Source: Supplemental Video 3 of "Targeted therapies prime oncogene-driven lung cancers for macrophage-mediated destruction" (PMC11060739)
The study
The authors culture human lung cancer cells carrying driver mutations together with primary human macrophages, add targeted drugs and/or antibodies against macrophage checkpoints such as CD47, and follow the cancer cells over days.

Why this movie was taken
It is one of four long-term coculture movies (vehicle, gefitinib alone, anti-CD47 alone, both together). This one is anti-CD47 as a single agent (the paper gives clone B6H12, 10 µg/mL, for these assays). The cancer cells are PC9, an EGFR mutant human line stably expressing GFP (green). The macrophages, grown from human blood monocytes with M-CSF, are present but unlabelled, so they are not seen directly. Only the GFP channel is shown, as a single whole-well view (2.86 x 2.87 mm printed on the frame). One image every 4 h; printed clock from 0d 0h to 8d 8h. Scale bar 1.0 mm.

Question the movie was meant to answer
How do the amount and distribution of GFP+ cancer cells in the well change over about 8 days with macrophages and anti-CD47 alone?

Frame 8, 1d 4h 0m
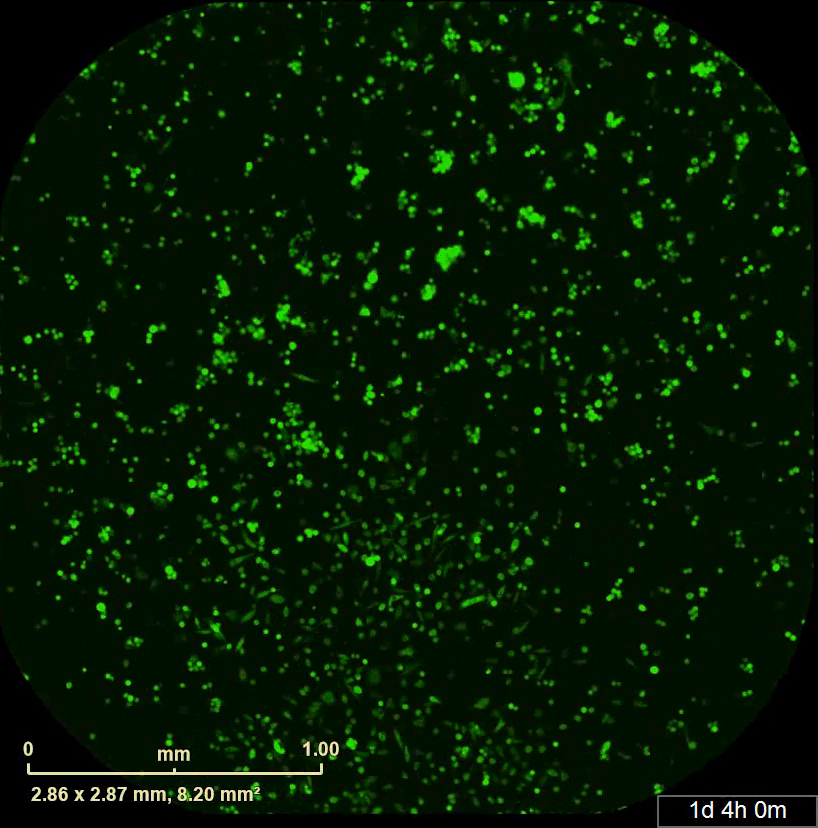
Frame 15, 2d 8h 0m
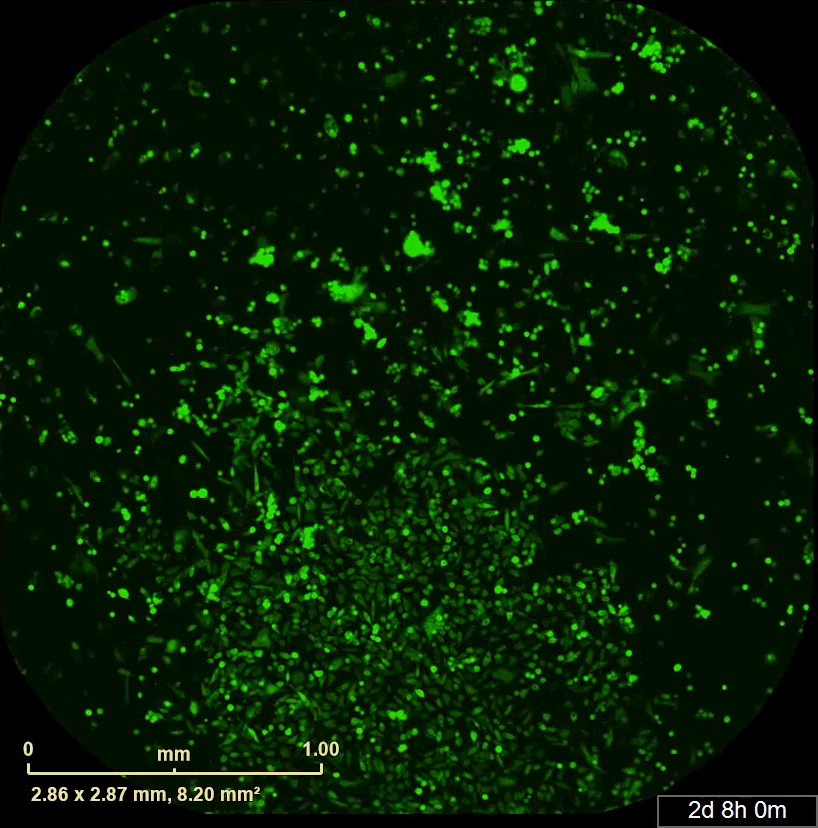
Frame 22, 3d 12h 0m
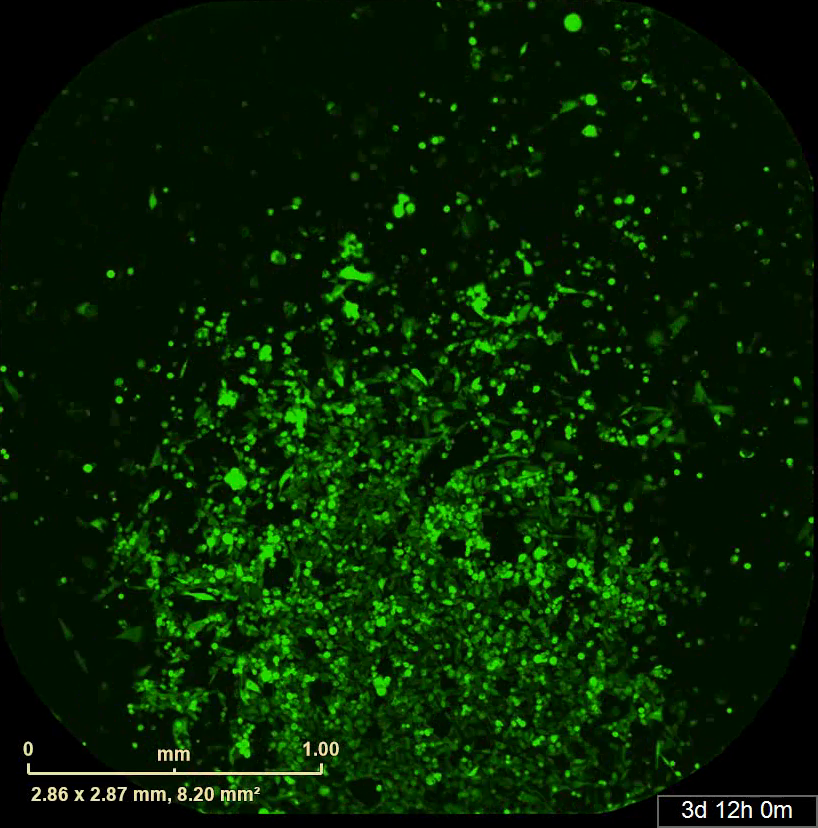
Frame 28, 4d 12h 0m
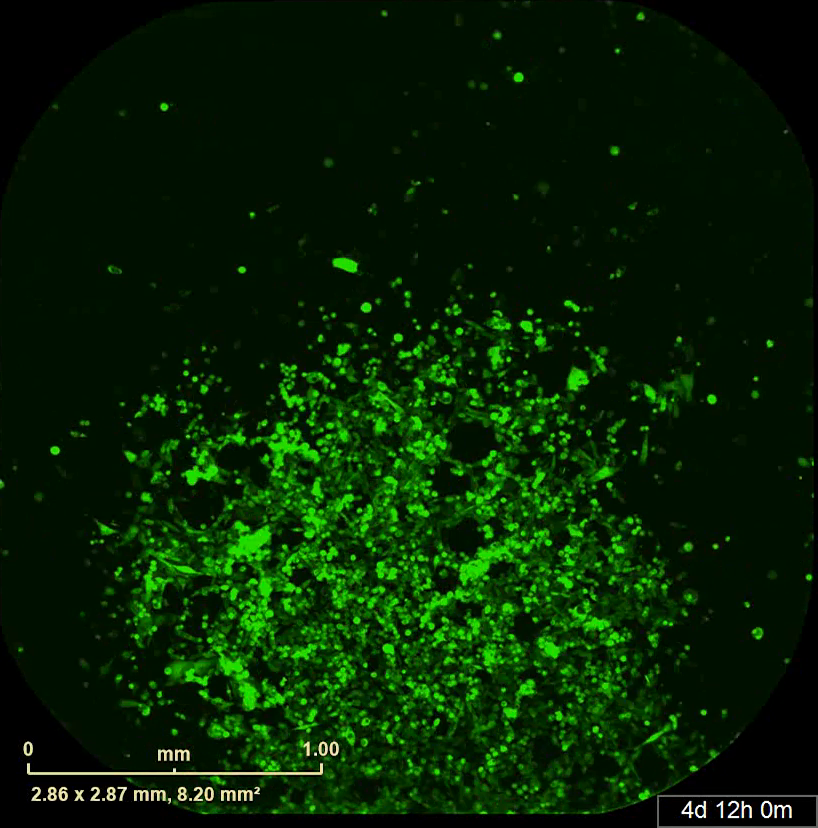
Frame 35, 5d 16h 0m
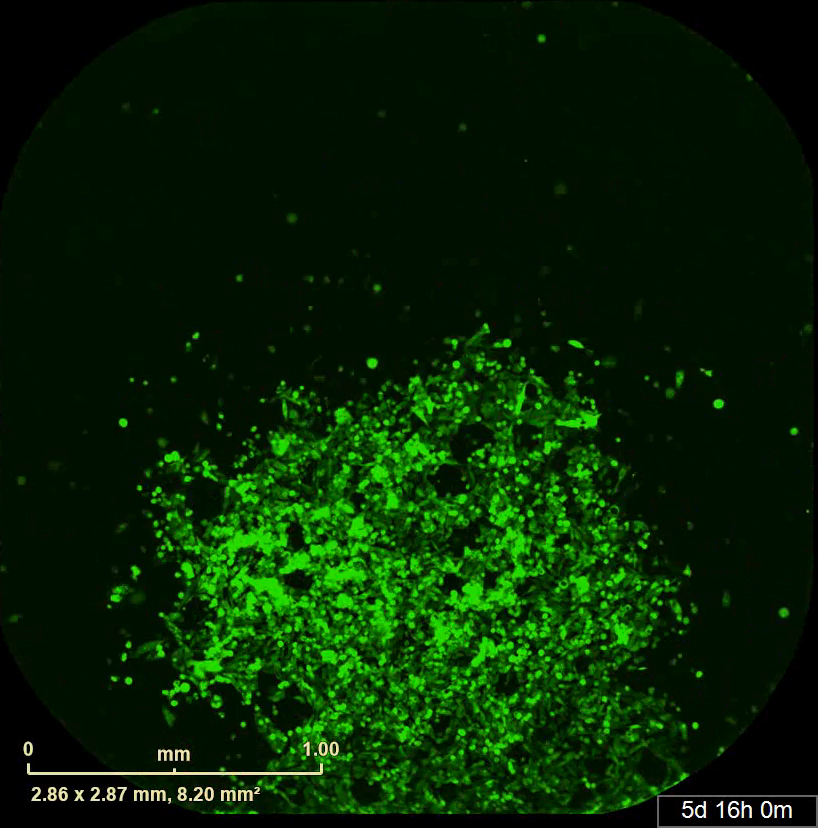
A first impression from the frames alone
Cells that attach and spread in the first day mark out the only surviving colony. Frames: from about 12-20 h only the lower-central PC9 cells become elongated and dim. This patch becomes the dense sheet and is all that remains after about 4d 8h, while round, clumped cells elsewhere are lost. The split in cell state comes 1-2 days before the split in survival. Established: CD47 blockade releases SIRPα restraint on macrophages, and the background predicts no spatial pattern. Inference: either macrophages are locally sparse here, or firmly attached, densely neighboured PC9 cells are protected from engulfment. In both cases escape from anti-CD47 would depend on local conditions more than on the average dose in the well. Early state could also be only a readout of early macrophage contact, so cause and marker are not separated.

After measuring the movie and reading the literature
Early spreading marks where cancer cells later survive
In the single well given only an antibody that unleashes macrophages, the region where cancer cells flattened in the first day became the core of the one patch left a week later, while cells elsewhere stayed round, clumped and vanished; why this place was spared is untested.

What decides where cancer cells escape macrophages cannot be settled here: macrophages are unlabelled, there is one anti-CD47-alone movie, and no such well without macrophages was available.

What is seen is clear in that one well. PC9 cells all begin round. Between 8 and 24 h those at the lower centre flatten; those elsewhere stay bright and round and gather into clumps. A week later only a sheet at the lower centre remains. The map of dim, flattened cells forecasts the final footprint at 12 h (AUC 0.80) and 20 h (0.92), though not at 0 h (0.32), and beats nearly all rotated maps. Cells far from the patch disappear mainly from day 2.3 to day 5, about 1.5-2 days after the shape split. The early patch covers 72% of the final sheet, so it marks the core and not the whole outline.

Several measurements limit this. In an object-based analysis a simple count predicts about as well as dimness from 12 h, and an elongation score was already raised at 0 h. In the combination well the last cells were not flatter early: the marker holds in 1 of 2 anti-CD47 wells. The lower centre is also the better place to grow or persist in all three other movies, two of them without anti-CD47.

The controls still change the reading. Cells flatten over the whole well in 2 of 2 wells without anti-CD47, and in 0 of 2 with it. The surviving patch is the normal part of the well; it doubles in about 20 h, like the same area in vehicle. It began with no excess of cancer cells, which argues against protection by early crowding.

I favour a local shortage of macrophages (45%), over a position effect on attachment or settling (30%). Phase images of other wells show uneven lawns, but the clearest gap, with erlotinib, is poor in cancer cells too. The published anti-CD47 focus lies centre-left, so location is not fixed.

The paper reports that foci remain and shows one. Among papers opened, PMC10103980 already argues that macrophage number must overcome tumour-cell cohesion. What is left as new is a first-day shape difference at the future survivor, in one well. The test is available to the authors: phase images were taken every 4 h, so day-1 macrophage density could be mapped against day-8 survival across replicate wells.

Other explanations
(a) Position or handling effect on attachment and accumulation (settling, pipette tip, tilt, coating), about 30%. For: lower-centre advantage in all 4 movies, earlier flattening there with gefitinib, lower-central last remnants in the combination. Against: cells elsewhere flatten normally without anti-CD47, and the published anti-CD47 focus lies elsewhere. It could also cause a macrophage gap.
(b) Firm attachment or dense neighbours protect from engulfment, about 15%. Against: no density advantage at 0 h; survivors in the combination were not flatter early. For: object count is already predictive by 12 h (AUC 0.74), and cohesion is argued to protect tumour cells; may explain persistence after day 2.
(c) Antibody alone rounds or clumps PC9, about 5% as sole cause. Against: the patch is in the same medium. Not tested without macrophages.
(d) Sheet built by immigration, about 3%. Against: steady doubling like vehicle. Not tracked; clumps at the rim may join.
(e) Optical or display artefact, about 2%. Against: no drift, same area normal in controls.

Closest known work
Nearest opened: PMC11060739 (source) reports that foci remain after anti-CD47; left as new is only the first-day shape difference at the future core, in one well. PMC10103980 (opened) cites earlier cooperative phagocytosis work: large numbers of macrophages must overcome cohesion between solid tumour cells, with CD47 disruption and opsonising IgG. Same idea of macrophage number against cohesion; differs in mouse B16F10 tumoroids and no early cell-shape readout in the passages read. PMC4567017 (opened): B6H12 raises phagocytosis of gastric cancer cells and did not change their proliferation or apoptosis in vitro; no spatial readout in the passages read. PMC10791169 (cooperative phagocytosis paper) and PMC10028834 (preprint of the source) could not be opened. Abstract only: PMC5945676 (B6H12 needs immobilisation to kill cells directly), PMC9026896 (CD47 deletion alone insufficient against solid metastases).

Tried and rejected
Object elongation score: noisy per frame and already raised at 0 h, so the dim-pixel map was used for the main claim; the object analysis does not show shape beating object count. Marker tested in the combination well: failed. Same-place growth in the other wells: the lower centre is favoured there too, which weakened the macrophage-gap account. Seeding density as the origin: rejected from frame 1. Cells were not tracked at 4 h steps. Macrophage density could not be measured in any movie well. Literature was searched by titles and abstracts only; no match is weak evidence.

